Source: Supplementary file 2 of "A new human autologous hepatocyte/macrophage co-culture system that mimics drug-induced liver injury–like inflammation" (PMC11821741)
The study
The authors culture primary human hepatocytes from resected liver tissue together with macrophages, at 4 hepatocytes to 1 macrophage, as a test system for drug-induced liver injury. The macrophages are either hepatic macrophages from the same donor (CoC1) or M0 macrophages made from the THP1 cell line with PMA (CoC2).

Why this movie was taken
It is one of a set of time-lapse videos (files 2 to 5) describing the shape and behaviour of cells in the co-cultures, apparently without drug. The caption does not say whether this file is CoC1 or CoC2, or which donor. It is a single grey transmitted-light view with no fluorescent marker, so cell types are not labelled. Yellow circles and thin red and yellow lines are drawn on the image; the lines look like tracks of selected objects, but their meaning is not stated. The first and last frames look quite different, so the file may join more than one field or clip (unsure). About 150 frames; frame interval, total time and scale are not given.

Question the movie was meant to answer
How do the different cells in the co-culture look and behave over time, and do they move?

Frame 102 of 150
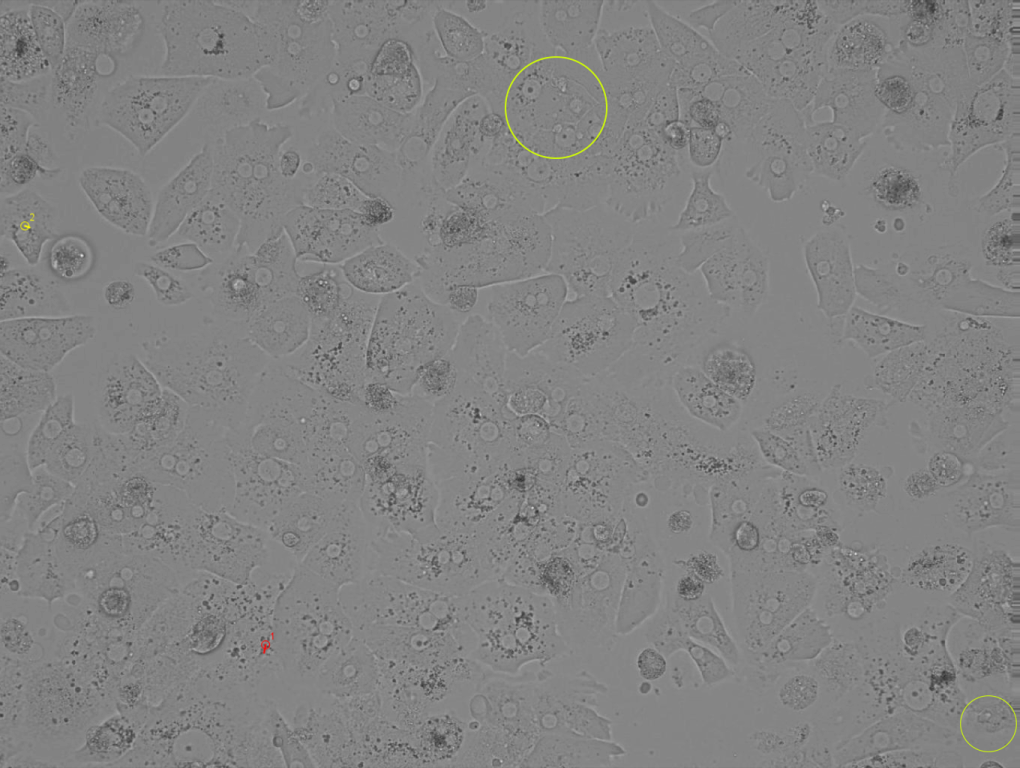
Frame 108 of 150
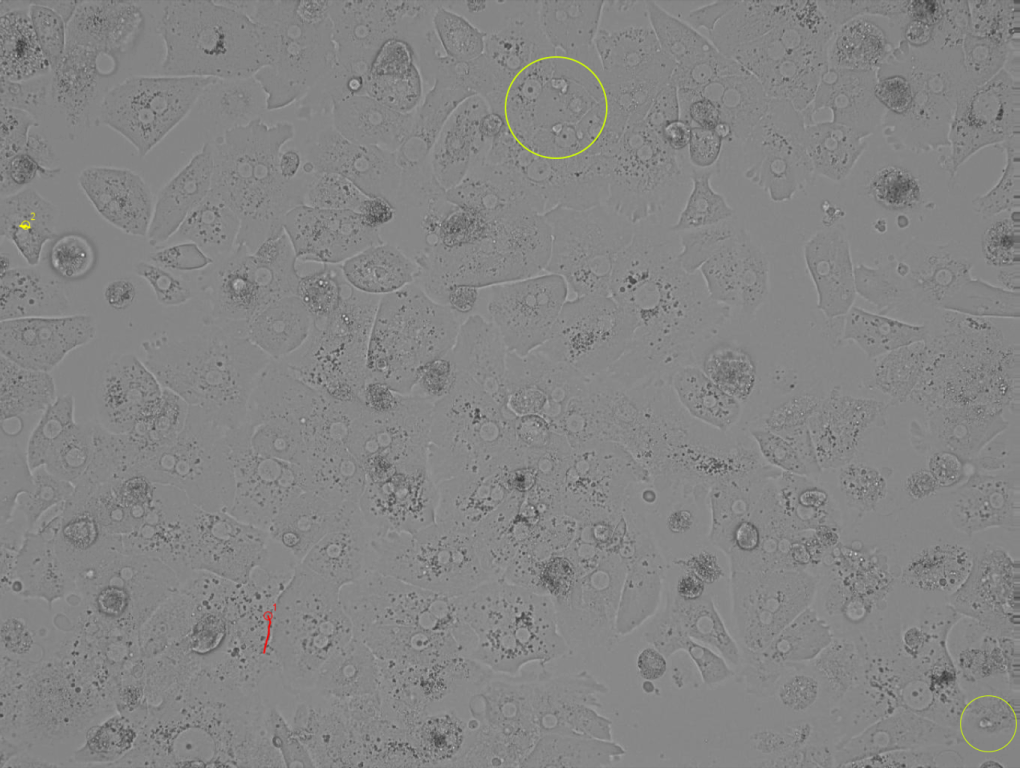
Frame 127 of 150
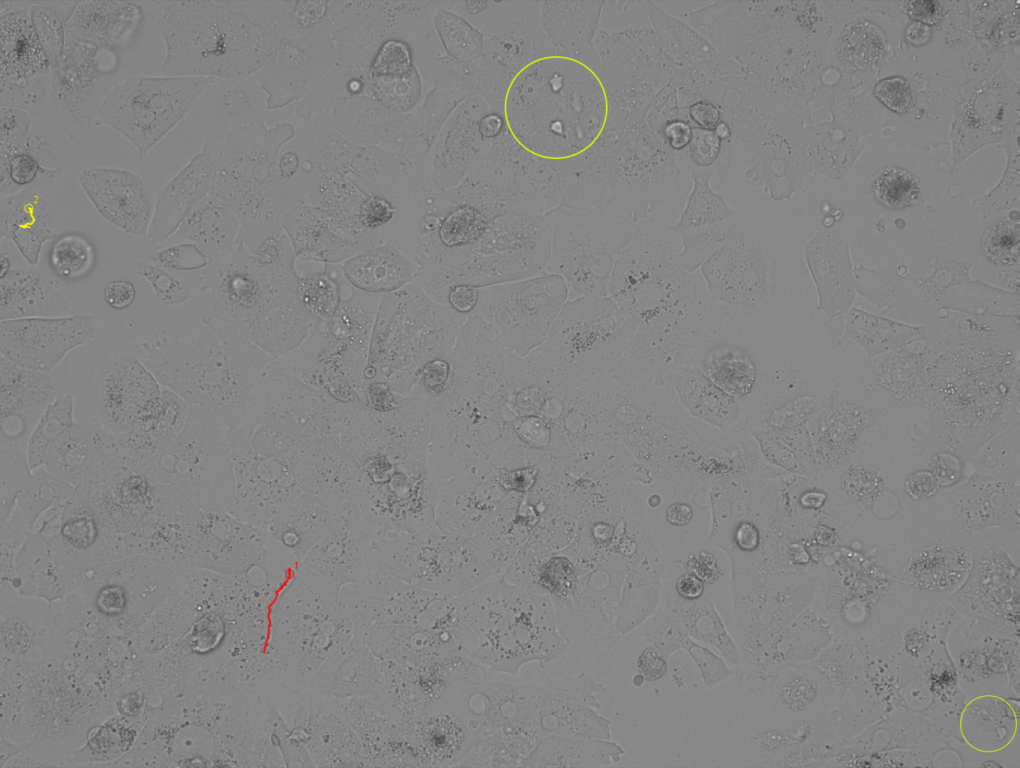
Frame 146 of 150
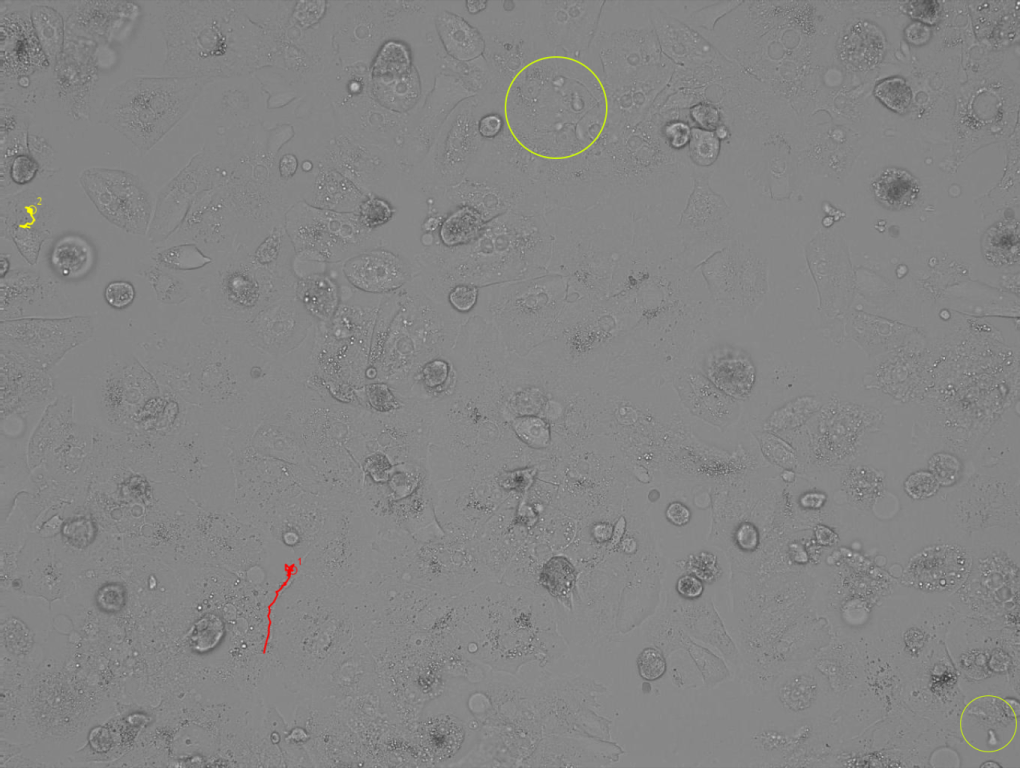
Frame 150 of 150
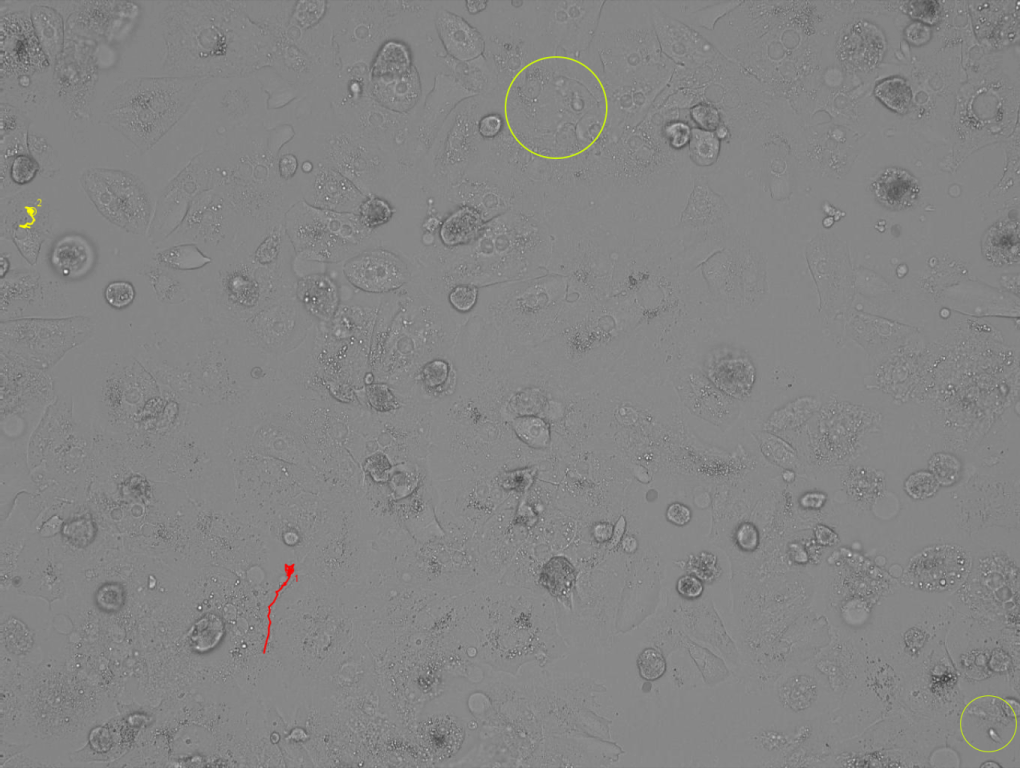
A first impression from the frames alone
Small cell leaves a hepatocyte edge, crosses to bare dish and crawls with a thin trailing tail. Seen: a body about one hepatocyte nucleus wide shifts along a hepatocyte margin, crosses onto bare dish, trails a tail, contracts, stretches and ends comet-shaped. Established: a front with a retracting tail is typical amoeboid motility. Inference: this is the clearest motile non-hepatocyte in the file. It looks unlike the compact granular bodies one might first call macrophages. It could be a small macrophage, a carried-over lymphocyte, or a telocyte-like liver cell.

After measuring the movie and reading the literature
Small cell wriggles out from a hepatocyte's edge
In one human liver cell culture film, one small unlabelled cell, about as wide as a hepatocyte nucleus, moves roughly a body length past a hepatocyte's edge and then squirms there, an instance of behaviour the authors already report as migratory macrophages.

What cannot be tested comes first. The filmed cell carries no marker, no frame interval or scale was found, no hepatocyte-only film is listed, and the Fig. S3 image would not open. So the cell's type, its speed and the cause of its movement remain unknown.

What is seen is one cell in one field. In the lower circle of the third field a small body, about as wide as a typical hepatocyte nucleus, rounds, stretches and shifts while its surroundings stay still. In frames 121-150 it was tracked in 27 of 30 frames with a median step of 2.8 px; none of 14 stationary bodies measured alongside exceeded 0.81 px, and the background moves no more than 0.1 px per sampled frame. Drift or debris does not explain this.

Three parts of the first reading did not survive. The cell is already active over or under the hepatocyte by frames 105-109, before 119. Having moved about one body length past the granular margin, including one poorly bridged jump at 120-121, it stays: its net shift over the last 30 frames is 11 px against a path of 87 px. And the tail is not shown to trail. In 11 elongated frames the thin end points backward in 5, forward in 2 and obliquely in 4; the final comet shape is one of the forward ones. The clear ground is probably bare dish, though a thin cell sheet is not excluded.

The supplement's legend lists this file as the co-culture with same-donor macrophages, though at least one other file does not match its legend. The paper reports stationary spherical and migratory stretched macrophages, and crawling under and between hepatocytes. The authors circled this cell. Small tracked movers also appear in 4 of 5 other movies. The event therefore belongs to a behaviour already in the source paper.

Identity is a matter of inference. Macrophages were added, and fixed co-cultures contain CD68+ cells, so a small macrophage is most likely (55%). Separation was by 20 minutes of adhesion alone, and the authors themselves suggest contamination for movers in the THP1 co-culture, so a lymphocyte is possible (28%). The nearest outside paper I opened describes small telocyte-like cells exploring hepatocyte borders in rat cultures, but those make fast, long runs. What is left as new is a detail of a single cell, of low interest.

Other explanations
1. Carried-over lymphocyte, 28%. For: body about as wide as a small hepatocyte nucleus, smooth, quick shape change; adhesion-only preparation; the authors suggest contamination of the hepatocyte batch for CoC2 migratory cells. Against: non-adherent cells were removed. Not tested: no CD45 or CD3 stain found.
2. Telocyte-like cell, about 10%. For: rat cells of this kind are small, plastic, move along and beneath hepatocyte borders and pause locally. Against: rare there, very thin processes, fast long-range runs; none seen here, and speed cannot be compared.
3. Two bodies swapped at 120-121, about 10%. For: one-frame jump. Against: faint bridge at 120 and one plausible mover at a time in 109-150. The squirming from 121 on would still be one cell.
4. Passive debris or bleb, under 3%. Against: 0 of 14 controls move as much; neighbouring debris is still.
5. Focus artefact alone, under 3%. Focus drift alters contrast but does not displace one body against fixed neighbours.

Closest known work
Nearest: PMC11821741 (source, opened): same film and same behaviour class; identity assigned from shape and mobility.
PMC13511627 (opened, passages): live imaging of telocyte-like cells in RAT primary liver cultures. Same: small, plastic cells moving along and beneath hepatocyte borders, with local residence; amoeboid Kupffer cells/macrophages too. Differs: rat, calibrated speeds (6-12 against about 1 um/min), long paths.
PMC4583235 (opened, passages): human liver cell isolation with CD14 beads then adherence, stricter than here; no motility compared.
PMC5321563 and PMC3153890 (search abstracts only, not opened): lymphocytes crawl within human liver endothelial cells; front and retracting uropod are standard in T cells.
Left as new: only the detail of one cell leaving one edge and lingering, n=1.

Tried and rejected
Drift: rejected (0 of 14 controls). Padding: real but off the path. First trackers: mixed in hepatocyte texture; replaced by a check, which still loses 3 of 30 frames. One control window in a check gave only 2 points and was discarded. Tail as trailing uropod: tested, not upheld (5 backward, 2 forward, 4 oblique of 11; some displacements under 2 px, so directions are weak). Not runnable: marker identity, calibrated speed, hepatocyte-only control, Fig. S3 image.

